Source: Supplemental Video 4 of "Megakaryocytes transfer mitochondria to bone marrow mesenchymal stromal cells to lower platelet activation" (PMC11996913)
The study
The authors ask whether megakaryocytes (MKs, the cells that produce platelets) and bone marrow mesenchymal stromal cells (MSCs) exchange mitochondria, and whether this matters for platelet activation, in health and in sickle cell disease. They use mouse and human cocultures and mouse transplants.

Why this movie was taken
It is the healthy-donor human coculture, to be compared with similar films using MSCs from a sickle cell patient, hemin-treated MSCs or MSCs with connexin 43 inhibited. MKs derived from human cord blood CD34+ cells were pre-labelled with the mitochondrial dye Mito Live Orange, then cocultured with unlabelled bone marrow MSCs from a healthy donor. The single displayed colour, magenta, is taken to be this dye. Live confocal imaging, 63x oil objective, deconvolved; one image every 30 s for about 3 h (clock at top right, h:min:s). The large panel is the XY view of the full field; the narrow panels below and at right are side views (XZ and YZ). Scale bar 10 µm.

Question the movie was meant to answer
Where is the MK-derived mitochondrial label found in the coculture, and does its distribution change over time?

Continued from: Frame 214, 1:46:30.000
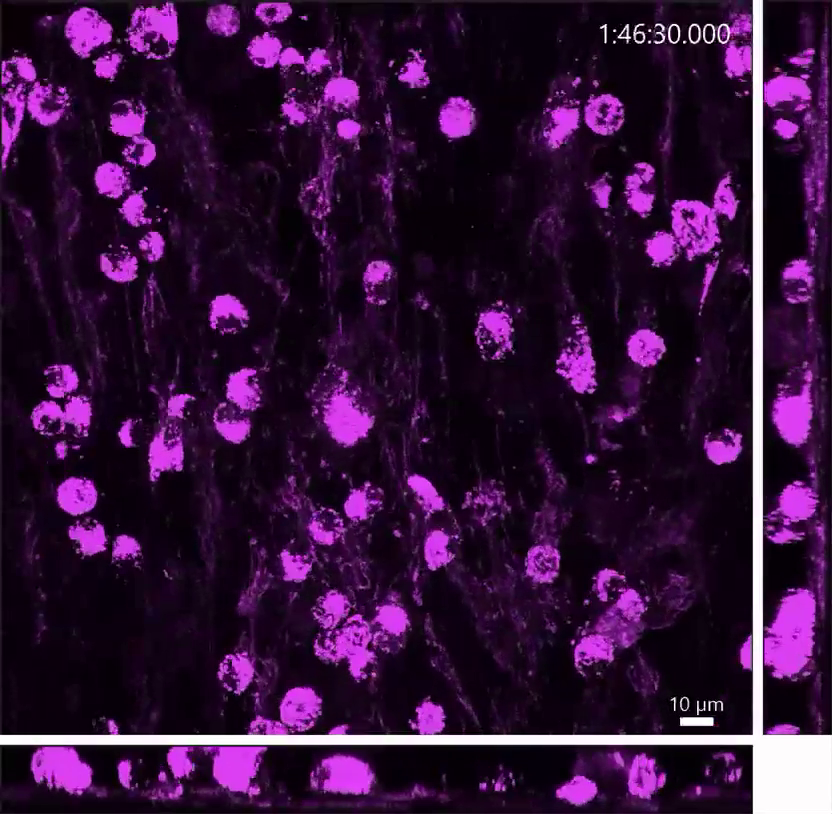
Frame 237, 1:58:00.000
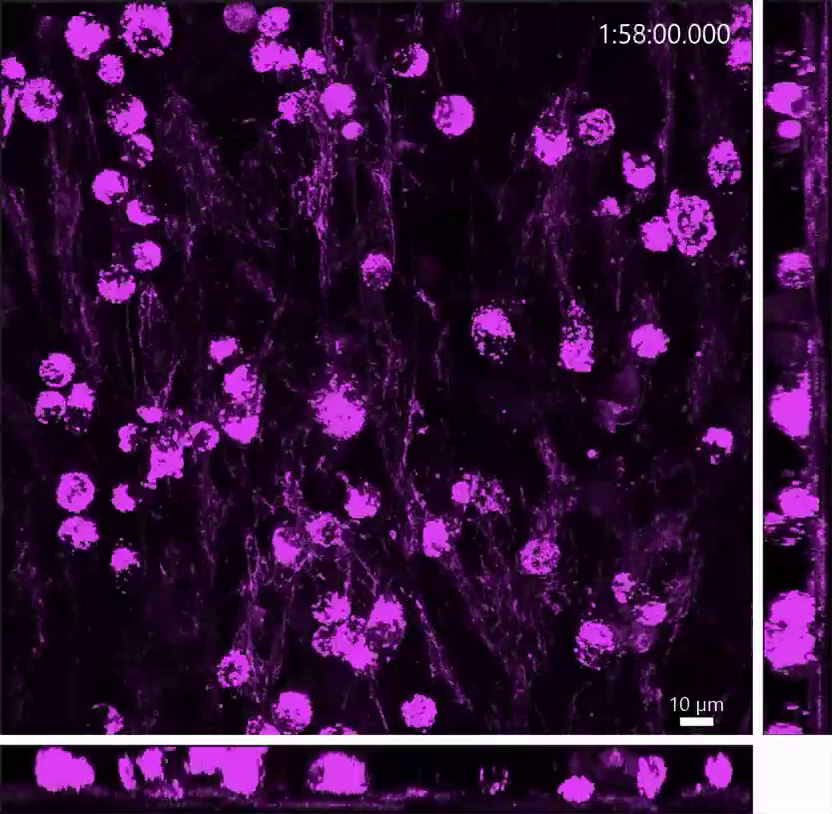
The stromal layer now shows its labelled mitochondria-like network more completely. Beaded, forked threads sharpen around the lower cluster, below the upper cluster and above the left oval megakaryocyte, and side view places the signal along the adherent plane at a steady depth. Dim rounded bodies stay dim, so the pattern probably reflects further label accumulation rather than a change of focus or display. Many strands gain clarity together, with no crossing seen, so transfer and leaked dye both remain possible.

Donors gather around the left oval megakaryocyte. A small ring-like cell fills in beside it between 1:50 and 1:52, probably settling from above. Another moves in from the left by about 12 µm, then slows. A third wanders before joining the neighbouring pair, suggesting crawling and adhesion rather than flow.

The rod beside the upper-right cluster, its broad end against a large donor there, keeps most of its length until 1:51. By 1:51:30 only a stub remains on that donor's flank, and by 1:52 it is gone. It was therefore an impermanent process, probably retracted by that donor within about a minute, although rapid detachment is possible. The lower-right cluster also loosens into separate cells, so many contacts remain reversible.

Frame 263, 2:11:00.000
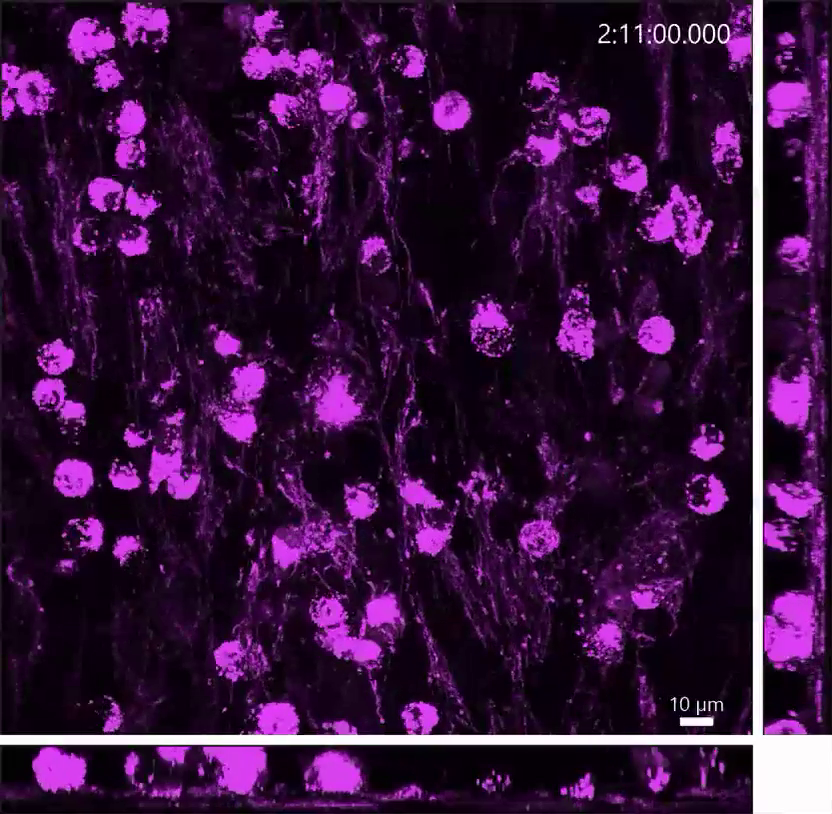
The stromal layer goes on gaining visible label, now as fine networks within spread cells. Branched threads sharpen beneath the upper-right megakaryocytes, and at lower right a finely speckled sheet roughly 25–30 µm across emerges as the donors above it rearrange, partly restoring my stromal reading there. The once evenly filled donor of that cluster has faded to a faint haze with small remnants beside the sheet, so it has lost dye, bleached, broken up or left the imaged depth, and some nearby specks may be its debris. Side views keep a nearly continuous signal at the adherent plane. Many areas change together without visible crossing, so transfer and leaked dye both remain possible.

Contacts keep turning over. A small cell slides about 15 µm around the flank of the left oval megakaryocyte, briefly separates below it, then presses back, suggesting crawling with reversible adhesion. Another donor moves about 16 µm up-field, its mitochondria now ringing an unlabelled interior; granular label persists in the stroma it passed over.

The patch right of the central megakaryocyte also survives a neighbour leaving by about 12 µm. At the right edge, a cell enters and joins another donor. The central megakaryocyte keeps its site, creeping only about 3–4 µm up-field.

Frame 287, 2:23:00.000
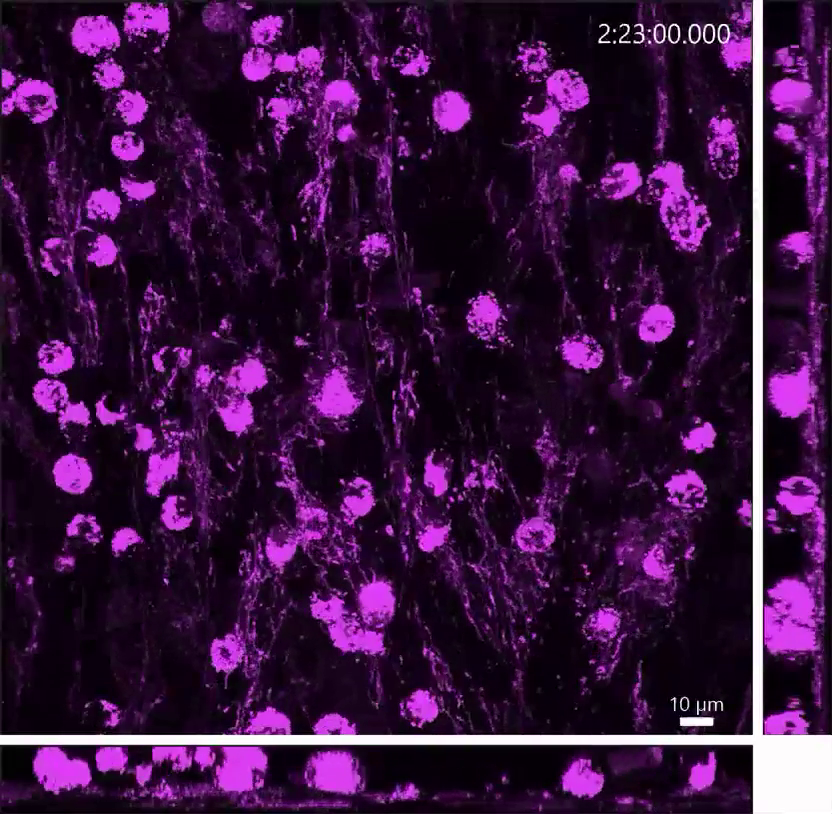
The stromal layer keeps its labelled mitochondria-like networks and resolves them further, while the megakaryocytes above it go on making and breaking contacts. Just right of the central megakaryocyte, a thin strand gives way to a denser row of short rods, and the loops up-field of the left oval group sharpen. Side view still places this label at the adherent plane, but small focus or stromal shifts could contribute, and no crossing is seen.

One donor right of centre is drawn out and tapered until 2:15, then rounds within two minutes and slides a few micrometres toward the lower edge, probably by retracting its rear. It leaves no bright patch, so departure need not deposit label. The small cell up-field of the left oval pair loses its compact signal from 2:13 and is specks by 2:19; it may have lifted off or broken up. A crescent-shaped cell appears nearby by 2:21, probably settling. Below, a neighbour presses against the left oval megakaryocyte at 2:15, then separates again.

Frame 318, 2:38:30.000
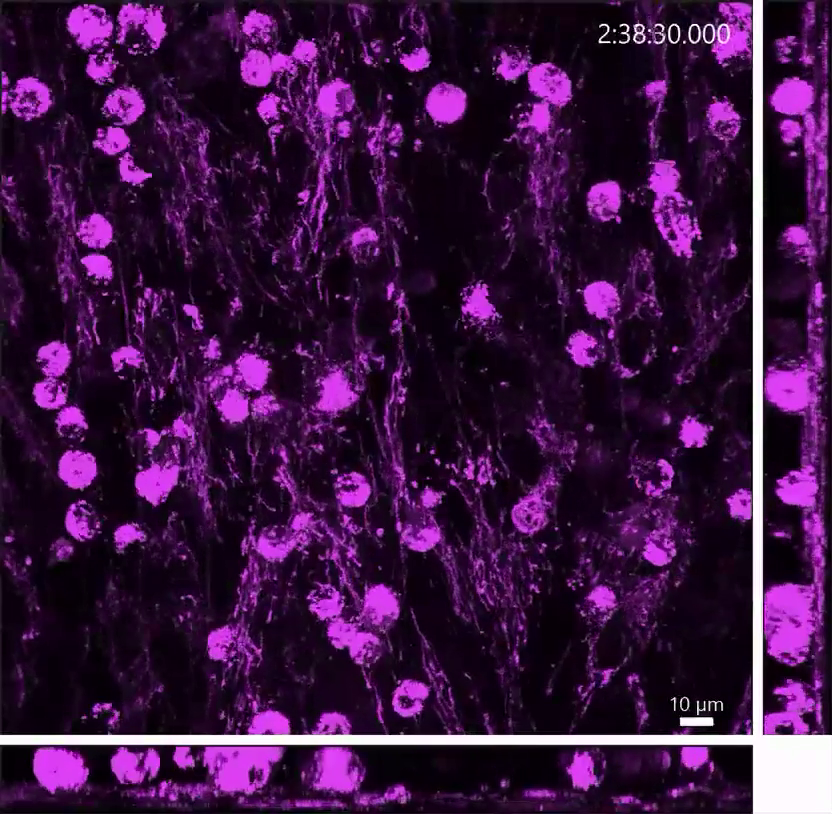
The stromal layer continues to show labelled mitochondria-like networks in more detail, while the megakaryocytes crawl over it. Right of centre, a round donor extends a point toward the centre by 2:31, elongates that way, then rounds up about 15 µm along by 2:38, consistent with a protrude-and-pull crawling cycle. Its departure exposes fine threads joining an arc around an unlabelled oval, probably mitochondria around a stromal nucleus. Part of that arc was already visible beside the donor, so this is mainly uncovering, not deposition.

At lower right, the speckled sheet now tapers into forked threads, and by 2:38 these begin to enclose a second unlabelled oval, strengthening the stromal reading there. Side views show stronger label along the adherent plane at a steady depth; dim rounded bodies remain dim. No crossing is seen, so leaked dye remains possible.

The lower cluster's fused-looking mass loosens into distinct round cells, so close packing there reflected reversible contact. The central megakaryocyte holds its site but its labelled footprint keeps shrinking, so it is rounding up, losing label at its margin, or both.

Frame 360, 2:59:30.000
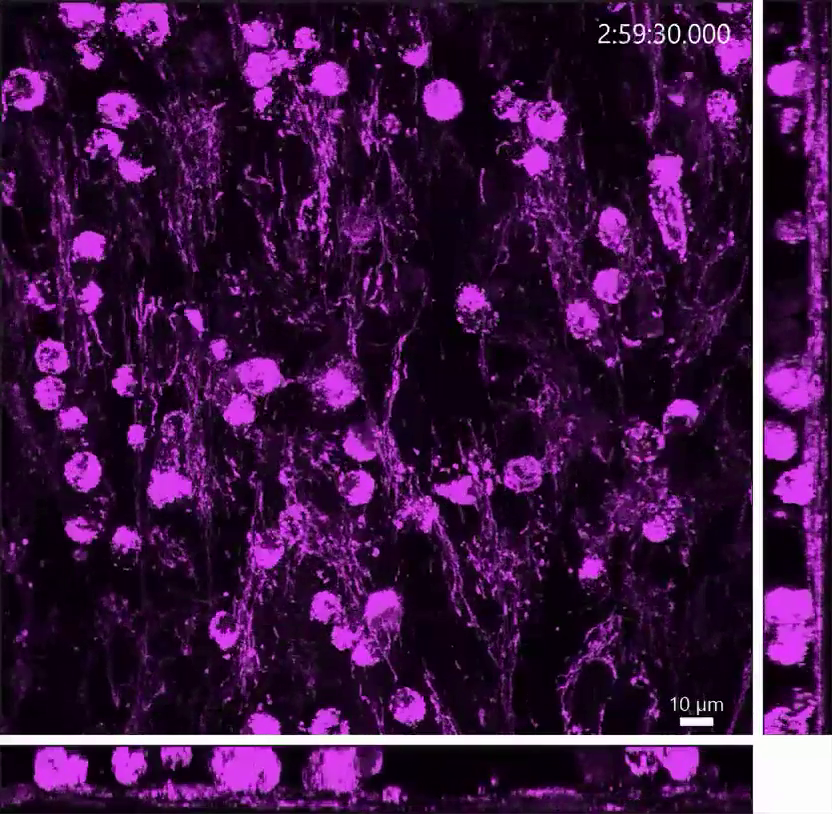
By the end of the film, the label lies in two compartments: bright donor megakaryocytes and mitochondria-like networks in the stromal layer, which showed no such networks at the start. This interval refines the pattern more than it adds to it. At lower right, threads outline an unlabelled oval, about 15 µm wide by the end and probably a stromal nucleus, from 2:40. The arch over it then advances about 10 µm toward the lower edge by 2:59 while a speckled mass of threads gathers behind it. That suggests a living stromal cell shifting its nucleus and mitochondria, and the donor above travels the opposite way, so the network is not its cargo. Side views keep the networks at the adherent plane. That fits mitochondrial import, but no crossing is seen, so leaked dye remains unexcluded.

Donors keep arriving and moving. One appears below the central megakaryocyte by 2:49, still above the stroma in side view. Another reaches the persistent granular patch by 2:45, then flattens against it, suggesting adhesion there. A donor with thread-like mitochondria crawls about 12 µm up-field.

Toward the right, one donor goes from bright and filled to a sparse granular ring between 2:49 and 2:56; it may have lost dye, shifted focus or been damaged. The central megakaryocyte keeps its site.

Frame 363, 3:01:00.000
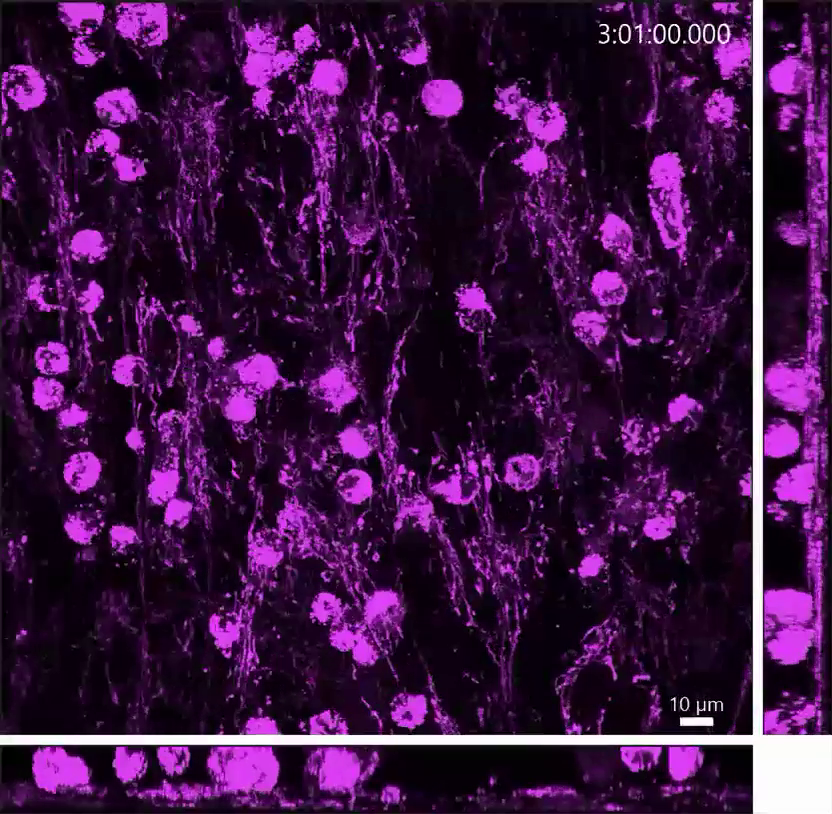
The two-compartment pattern holds through this last minute and a half: bright megakaryocytes lie over a stromal layer whose labelled, mitochondria-like networks keep their shape. The arch around the unlabelled oval at lower right and the strands near the central megakaryocyte barely move over this short interval while donors shift. These networks therefore belong to spread, adherent cells rather than to passing donors, but their persistence cannot distinguish imported mitochondria from leaked dye.

Contacts among donors still turn over. Below and left of the central megakaryocyte, one compact labelled mass resolves between 3:00:00 and 3:00:30 into two bodies whose centres lie roughly 8 µm apart. That is probably overlapping cells parting; the mass already had a bulge at 2:59, which makes a sudden division unlikely, though release of a fragment is possible. Toward the right, a donor shifts about 3–4 µm, consistent with crawling. The donor at the granular patch remains there, supporting adhesion, and no granule is seen crossing into stroma.

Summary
Labelled megakaryocytes settle onto an unlabelled stromal layer, adhere reversibly and crawl over it, while mitochondrial label builds up in that layer. At 0:00 the label sits almost entirely in compact donor cells. Most donors arrive in the first 45 min, when donor-labelled area roughly doubles and then levels off; stromal label keeps rising long afterwards. The large central megakaryocyte keeps its site, creeping slightly: it doubles its labelled footprint by 0:57, then gradually shrinks back and stands taller. Other donors cross 10–30 µm, gather and part. From about 0:20 to 1:06 one cluster bears a mitochondria-rich process, which is later short or hidden. Faint stromal label becomes convincing between 0:46 and 1:08, reaches half its final rise near 1:40, forms branched networks by 2:11 and slows after about 2:40. At 3:01 these networks run through much of the adherent plane, some arching around probable nuclei. Most donors above remain bright, but one evenly filled donor fades from saturation at 0:36 to a faint haze by 2:11. Mitochondrial import, perhaps followed by fusion with the host network, would explain the stromal label; so would leaked dye staining resident mitochondria.

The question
The movie answers clearly where the label is and that its distribution changes. At 0:00 it is almost confined to megakaryocytes; by 3:01 it is in both megakaryocytes and spread, probably stromal, cells. The frames at 1:23, 2:11 and 3:01 show the progression, and side views place the new label at the adherent plane beneath the donors. Its depth there stays steady from about 1:15 and dim rounded bodies fade rather than brighten, so neither focus drift nor a display change explains it. Whether mitochondria themselves were transferred is not settled: no granule was seen crossing, saturation hides loss from most donors, and this film has no leaked-dye control. Leakage is a live alternative, because mitochondrial dyes have stained recipient cells' own mitochondria without organelle transfer in other cocultures [PMC13030966]. Sickle cell and hemin companion films also develop widespread networks within about 2 h, but their donor numbers and displays differ, so rates cannot be compared. The file listed as the connexin 43 film shows the same field as the hemin film, so it provides no inhibitor control here.

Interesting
1. Many stromal cells acquire label together as whole networks. In areas no donor covered, the rise was about threefold on the display scale both near donors and more than 14 µm away. This favours a spread-out source such as leaked dye or vesicles over delivery at the contacts seen, though roaming donors and earlier contacts followed by fusion remain possible. I am confident of the pattern, not the cause. Dye-conditioned medium, and donors carrying a genetically encoded mitochondrial protein or distinguishable mitochondrial DNA, would separate these. A transwell alone would not, since dye can also pass by contact without matching mitochondrial transfer [PMC10917768].

2. Attached, elongated megakaryocytes pack mitochondria at one end, clearly at 1:23, sometimes tapering toward stromal threads. This may reflect migration polarity, nuclear displacement or preparation for export. The asymmetry is moderately certain; its purpose is a guess. Nuclear, membrane and microtubule markers, with microtubule or Miro1 disruption, could test it.

3. A granular patch right of the central megakaryocyte was already visible beside a donor at 1:23, stayed after that donor left around 1:28, and another donor later flattened there. It could be stromal label, deposited donor material or an adhesive site, but another departure exposed no bright patch. Confidence is low. Two-colour membrane and mitochondrial labelling, followed by correlative electron microscopy, could identify it.

